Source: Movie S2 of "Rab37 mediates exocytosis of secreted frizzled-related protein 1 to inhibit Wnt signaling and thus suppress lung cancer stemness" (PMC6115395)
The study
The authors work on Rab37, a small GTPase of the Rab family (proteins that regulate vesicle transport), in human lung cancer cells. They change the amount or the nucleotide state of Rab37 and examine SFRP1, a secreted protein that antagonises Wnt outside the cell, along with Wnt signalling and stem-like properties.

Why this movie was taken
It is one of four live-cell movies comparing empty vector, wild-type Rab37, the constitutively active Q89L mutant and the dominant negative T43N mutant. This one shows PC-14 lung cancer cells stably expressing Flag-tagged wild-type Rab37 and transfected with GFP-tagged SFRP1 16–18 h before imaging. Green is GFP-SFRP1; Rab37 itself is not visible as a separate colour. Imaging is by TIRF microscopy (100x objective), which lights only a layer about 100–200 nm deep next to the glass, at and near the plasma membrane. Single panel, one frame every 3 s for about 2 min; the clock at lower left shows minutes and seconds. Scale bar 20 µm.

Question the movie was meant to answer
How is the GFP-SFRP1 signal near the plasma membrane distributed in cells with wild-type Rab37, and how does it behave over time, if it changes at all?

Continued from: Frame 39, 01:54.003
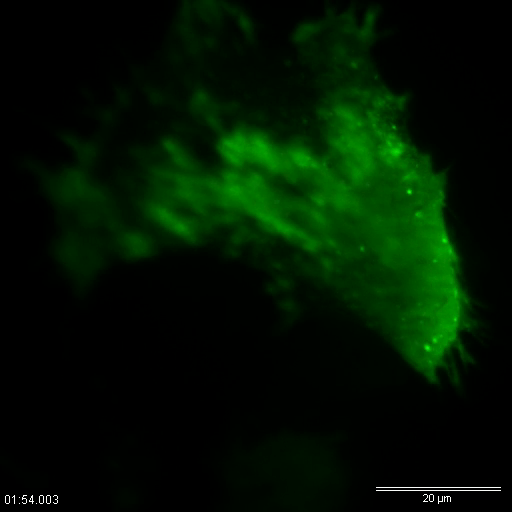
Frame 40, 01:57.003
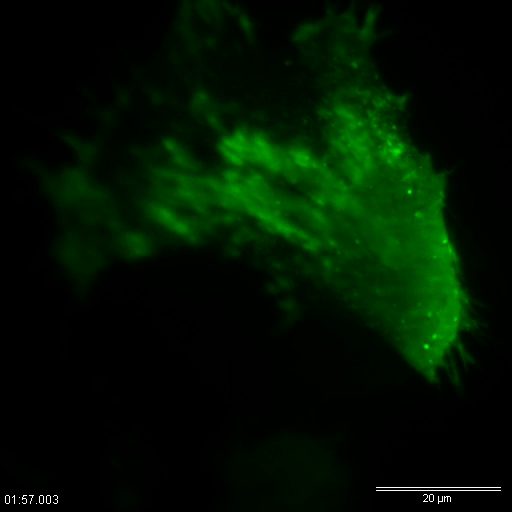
The SFRP1 carrier deep in the lobe continues its run, moving about 1.4 µm farther from the convex margin and the tip. Its speed rises again, to a little over 0.4 µm/s. A fourth successive inward step since its pause at 1:45, at uneven speed and with the vesicle still compact, fits motor-driven transport on a cytoskeletal track better than diffusion. It dims as the streaks sharpen, so focus probably accounts for much of that loss.

The early runner, the signal below it and the bright margin punctum do not measurably move. Near the tip, the carrier that had edged toward its neighbour shifts back by about 0.6 µm, leaving them about 2 µm apart. That reversal suits a loose tether or actin cage better than directed approach. A few micrometres inward of this pair, a punctum becomes clearer despite the dimming elsewhere, probably a carrier arriving or moving closer to the membrane. No carrier shows SFRP1 spreading away, so release remains unproven.

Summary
This PC-14 cell makes GFP-SFRP1, a secreted Wnt antagonist that normally leaves the ER and Golgi in vesicles that fuse with the plasma membrane. From 0:00, SFRP1 near the ventral membrane forms compact puncta, probably carriers, as well as diffuse signal and coarse streaks. The streaks keep their arrangement for two minutes. They sharpen and blur in alternate frames, which marks an alternating focus, and gradually lose about 40% of their contrast, which slow focus drift could also explain.

Individual carriers alternate between restraint and transport. One moves about 1.1 µm inward by 0:06, pauses, shifts back toward the margin at 1:03–1:06 and 1:21, then stays put. Carriers gather near the pointed tip from 0:18 to 0:30, and that region stays populated while its members rearrange and exchange. A bright carrier becomes visible there at 1:27, moves about 3 µm toward the tip while brightening and slowing, and is held from 1:42. Deeper carriers run inward at up to about 0.7 µm/s (0:36–0:48), and at 0.2–0.5 µm/s with a pause near 1:45 (1:36–1:57). These runs suit motors on cytoskeletal tracks; the pauses suit tethers or cortical actin. No loss shows spreading SFRP1, so release was never demonstrated.

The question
The movie answers it partly. Distribution and motion are clear in this one cell: SFRP1 carriers concentrate along the convex margin, near the tip and in the neighbouring lobe, while broader SFRP1 signal fills the lobe and arm (0:00, 1:06, 1:57). Most tracked carriers are held for seconds to tens of seconds, and a few travel. Bright carriers increase near the tip, but the number in the whole lobe does not rise clearly (about 16 at the start, 14–15 at the end). Secretion is not resolved, because retreat, focus shifts and fusion missed between 3 s frames can explain lost puncta. In the companion movies, shifts above 0.5 µm between frames are about as common among bright puncta in the Q89L cell (13%, against 14% here) and rarer in the vector and T43N cells (5% and 3%). That fits Rab37 activity promoting mobility, but with one cell each and much dimmer puncta in the T43N cell it does not establish it.

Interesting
1. *Return to a site.* The early runner sits at 1:57 within about 0.2 µm of where it began at 0:00, and a punctum below it ends about 0.5 µm from its starting place. Local cortical sites may recapture carriers. Identity is fairly secure, but site specificity is a guess. Test: faster two-colour TIRF with tethering or actin markers, then actin disruption.

2. *Inward transport.* One carrier travels about 6.6 µm away from the margin between 1:36 and 1:57, with a pause on the way. It could be an outbound carrier changing course or SFRP1 taken back up from the surface. The direction is well supported; its origin is unknown. Test: label surface GFP with an antibody and track uptake, alongside microtubule markers and nocodazole.

3. *Persistent streaks.* They could be SFRP1 bound under the cell or signal shaped by adhesion. In HeLa cells, secreted cargo captured under the cell is enriched at focal adhesions, where carriers preferentially release it (PMC6605799), so the two ideas may be linked. The streaks' persistence is well supported, their identity uncertain. Test: anti-GFP staining without permeabilisation, heparinase, paxillin and a membrane-marker control.

